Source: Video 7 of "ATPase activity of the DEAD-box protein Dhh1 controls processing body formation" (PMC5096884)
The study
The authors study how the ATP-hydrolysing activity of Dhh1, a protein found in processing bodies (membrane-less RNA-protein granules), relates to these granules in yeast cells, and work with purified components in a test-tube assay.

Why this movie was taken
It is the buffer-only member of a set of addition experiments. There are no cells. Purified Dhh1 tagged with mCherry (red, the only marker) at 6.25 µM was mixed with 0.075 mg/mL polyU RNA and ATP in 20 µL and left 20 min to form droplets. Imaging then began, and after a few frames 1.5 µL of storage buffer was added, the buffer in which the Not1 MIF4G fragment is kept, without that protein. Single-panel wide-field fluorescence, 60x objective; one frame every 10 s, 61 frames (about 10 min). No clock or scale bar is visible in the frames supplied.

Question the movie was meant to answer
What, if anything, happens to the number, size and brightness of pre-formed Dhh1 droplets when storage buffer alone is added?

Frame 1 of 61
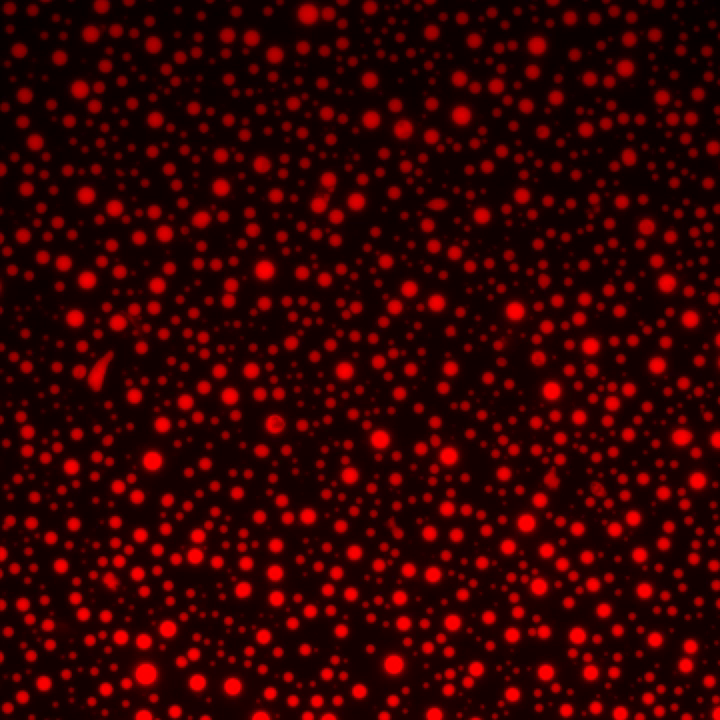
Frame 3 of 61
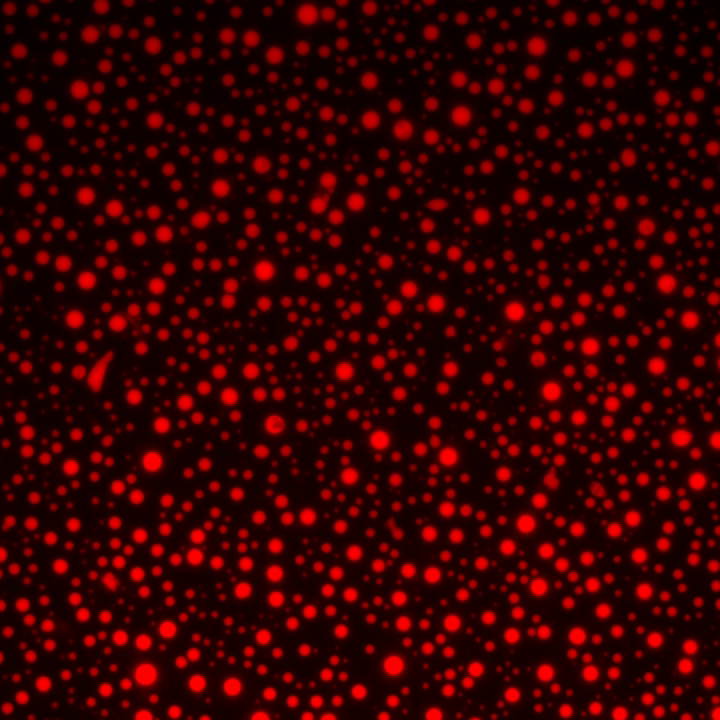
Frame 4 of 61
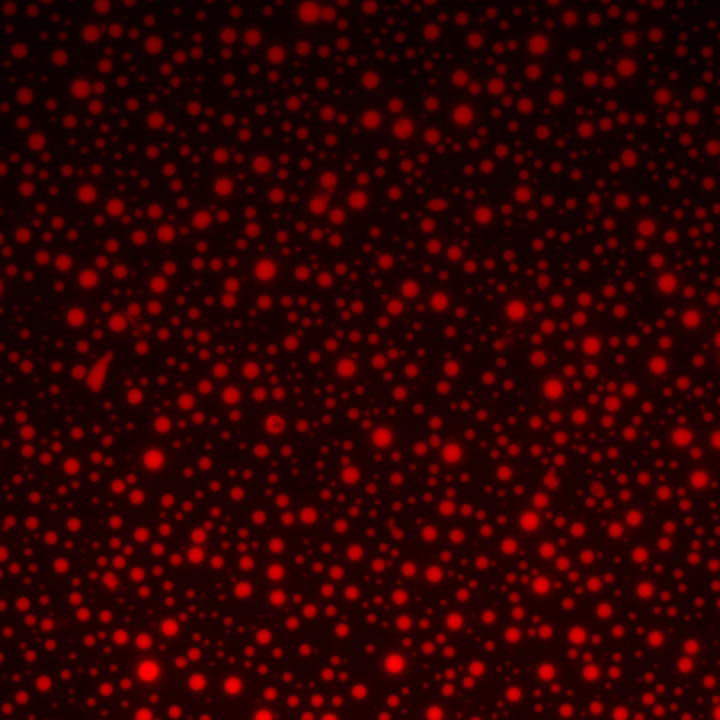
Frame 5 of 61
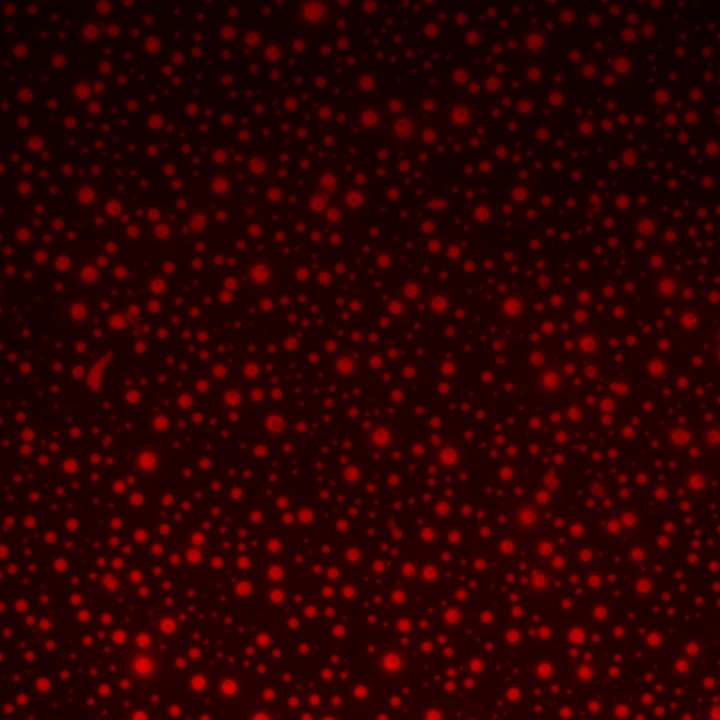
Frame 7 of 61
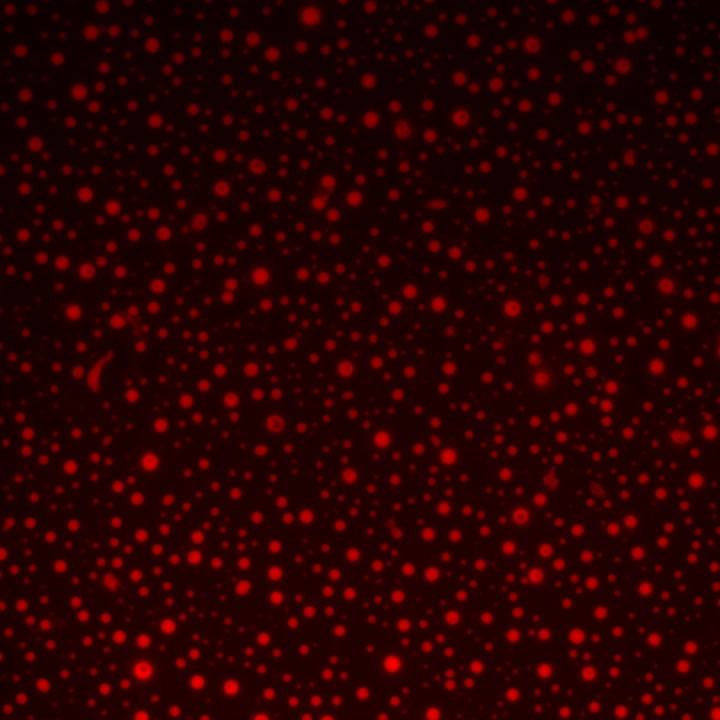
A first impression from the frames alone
The buffer-only control is not inert: about half of the condensed Dhh1 signal is lost within about 40 s. Seen: droplets are steady in frames 1-3. From frame 4 they dim at every size, then narrow by almost a fifth by frame 7, while the solution between them brightens. Droplet number hardly changes. Known: average dilution is only about 7%, and 6.25 µM Dhh1 is far above the condensation threshold cited in the notes. Inference: a component of the storage buffer, most likely salt that is locally high before mixing, weakens Dhh1-RNA contacts. The same step could be built into the start of any protein addition made in this buffer, so the effect of the added protein should be counted only beyond it. Bleaching does not predict a brighter solution, and a focus change alone does not explain narrowing that persists with sharp edges.

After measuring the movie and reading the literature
Buffer control alone shrinks Dhh1 protein droplets
In the one buffer-only movie, every Dhh1 droplet that could be measured lost signal after storage buffer was added (typically more than half within about 20-40 seconds) and tiny holes opened briefly in about a quarter of the largest droplets, although the paper says buffer has no effect.

What is not tested comes first. The paper's files contain no matched-buffer, graded-salt or fixed-focus control, and only one buffer-only movie. The effect can be measured; its cause can only be inferred.

The effect itself is plain. Droplets are constant for three frames. In frame 4 they dim to two thirds without narrowing. By frame 7, all 372 tracked droplets (of 382) have less than 70% of their signal, 360 have less than half, and 364 have narrowed by more than a tenth. The solution brightens in frames 4-6, then darkens. Small droplets lose the largest fraction. Object counts fall by 14%.

Two details refine the first reader's account. Brightness corrected for thickness recovers from 0.67 to 0.85 by frame 12 and 0.92 at the end, while radius stays low and drifts to 0.74. So the early dimming mostly passes and the loss of volume does not. And dark holes open in 24 of 91 large droplets, in none of 713 smaller ones, and are gone by frame 15. The detector misses shallow holes and small droplets may hide them, so this is a lower bound. Known condensates form such holes when their surroundings change quickly, more so when large (PMC9908939).

Some measurements count against a purely chemical reading. The first dim frame is remarkably uniform, and in Videos 6 and 8 the matching frame lacks a clear background rise and is slightly softer. An optical share of that one frame is possible. It cannot explain lasting narrowing with sharp edges, or holes.

An abrupt step also starts both other addition movies and is absent without addition. Video 6's RNase was diluted in this buffer, and its first two frames after addition (integrated 0.74, 0.42) resemble buffer alone (0.66, 0.44); later it falls further, to 0.22. Those movies contain other proteins, so they agree with a buffer step without proving it. Not1 is much stronger: 0.13 in its second frame, with 150 of 327 droplets still traceable. The paper's conclusion about Not1 is not challenged.

Salt is a plausible but untested agent. Full mixing should add only about 7 mM (my estimate), and later work reports weaker salt sensitivity with RNA. A local pulse before mixing fits better, yet it predicts regrowth that is not seen, unless released protein is carried away.

The text and Video 7 legend deny a buffer effect; Fig 6C's buffer row shows it. What remains new is the measured course of this control and its brief holes, in one movie. Deciding test: add reaction buffer, matched buffer and graded-salt buffers under locked focus with inert beads.

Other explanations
1. Optical change (lamp, focus, light path). For: frame 4 dims by a uniform 32% (IQR of ratio 0.66-0.69, 750 droplets) with unchanged radius; in Videos 6 and 8 the matching frame has little or no background rise, and is slightly softer (edge 0.265 to 0.255; 0.281 to 0.276). Against: in the main movie dim pixels rise (11 to 15) as bright ones fall (177 to 130), edges stay sharp, narrowing is permanent, holes appear. Whole explanation 0.05; contributor to frame 4, 0.25.
2. Bleaching. Against: flat before addition in three movies, no step in Video 5, brightness per thickness recovers. Slow bleaching of the solution late on is not excluded. As cause of the step 0.01.
3. Average 7% dilution. Too small for a halving, but it may help prevent regrowth. 0.05.
4. Flow carrying off dilute protein or shearing droplets. 372 of 382 droplets stay in place at frame 7, so wash-away of droplets is excluded for those; loss of dilute protein by flow is not. As main cause 0.1.
5. Non-salt component: pH, glycerol, DTT; trace nuclease for the late shrinkage. Not separable here. 0.3.

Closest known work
Nearest: PMC9908939 (opened). Same: dilute holes form inside condensates on quick composition change, more in larger ones, and are removed when the change is reversed. Different: poly-rA/PEG with temperature and stress granules with added nucleic acid; no Dhh1, no buffer control.
PMC9156751 (opened, passages): same Dhh1/polyU/ATP system; RNA makes condensates less salt-sensitive; no buffer-addition time course found in the passages read.
PMC6366900 (opened, passages): same group; equalises volumes with storage buffer from the start; no addition to pre-formed droplets found in the passages read.
PMC10275875 (abstract only): vacuoles in DNA droplets caused by enzymatic cutting.
Left as new: the size and course of the buffer step in this control, and transient holes in Dhh1 droplets without RNase or Not1. The physics is known.

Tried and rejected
Defocus: rejected by edge sharpness with a blur control. Uniform lamp loss: rejected in the main movie by intensity-binned mapping, not fully in Videos 6 and 8. Spatial front: none in the main movie; gradient in Video 8 (0.59 to 0.82). Bleaching: rejected for the step. Hole detection: background rate is up to 1 call per frame before addition in Video 6 and up to 2 in Video 5 (no addition), so single calls mean little; the main movie has 0 before addition and 0 in frames 15-61. In Video 6, 9 hole calls could not be assigned to a droplet, and in Video 7, 2. Video 6 tracking falls from 422 to about 310, so its later medians describe survivors. A literature search for a buffer-addition artefact found no direct match.

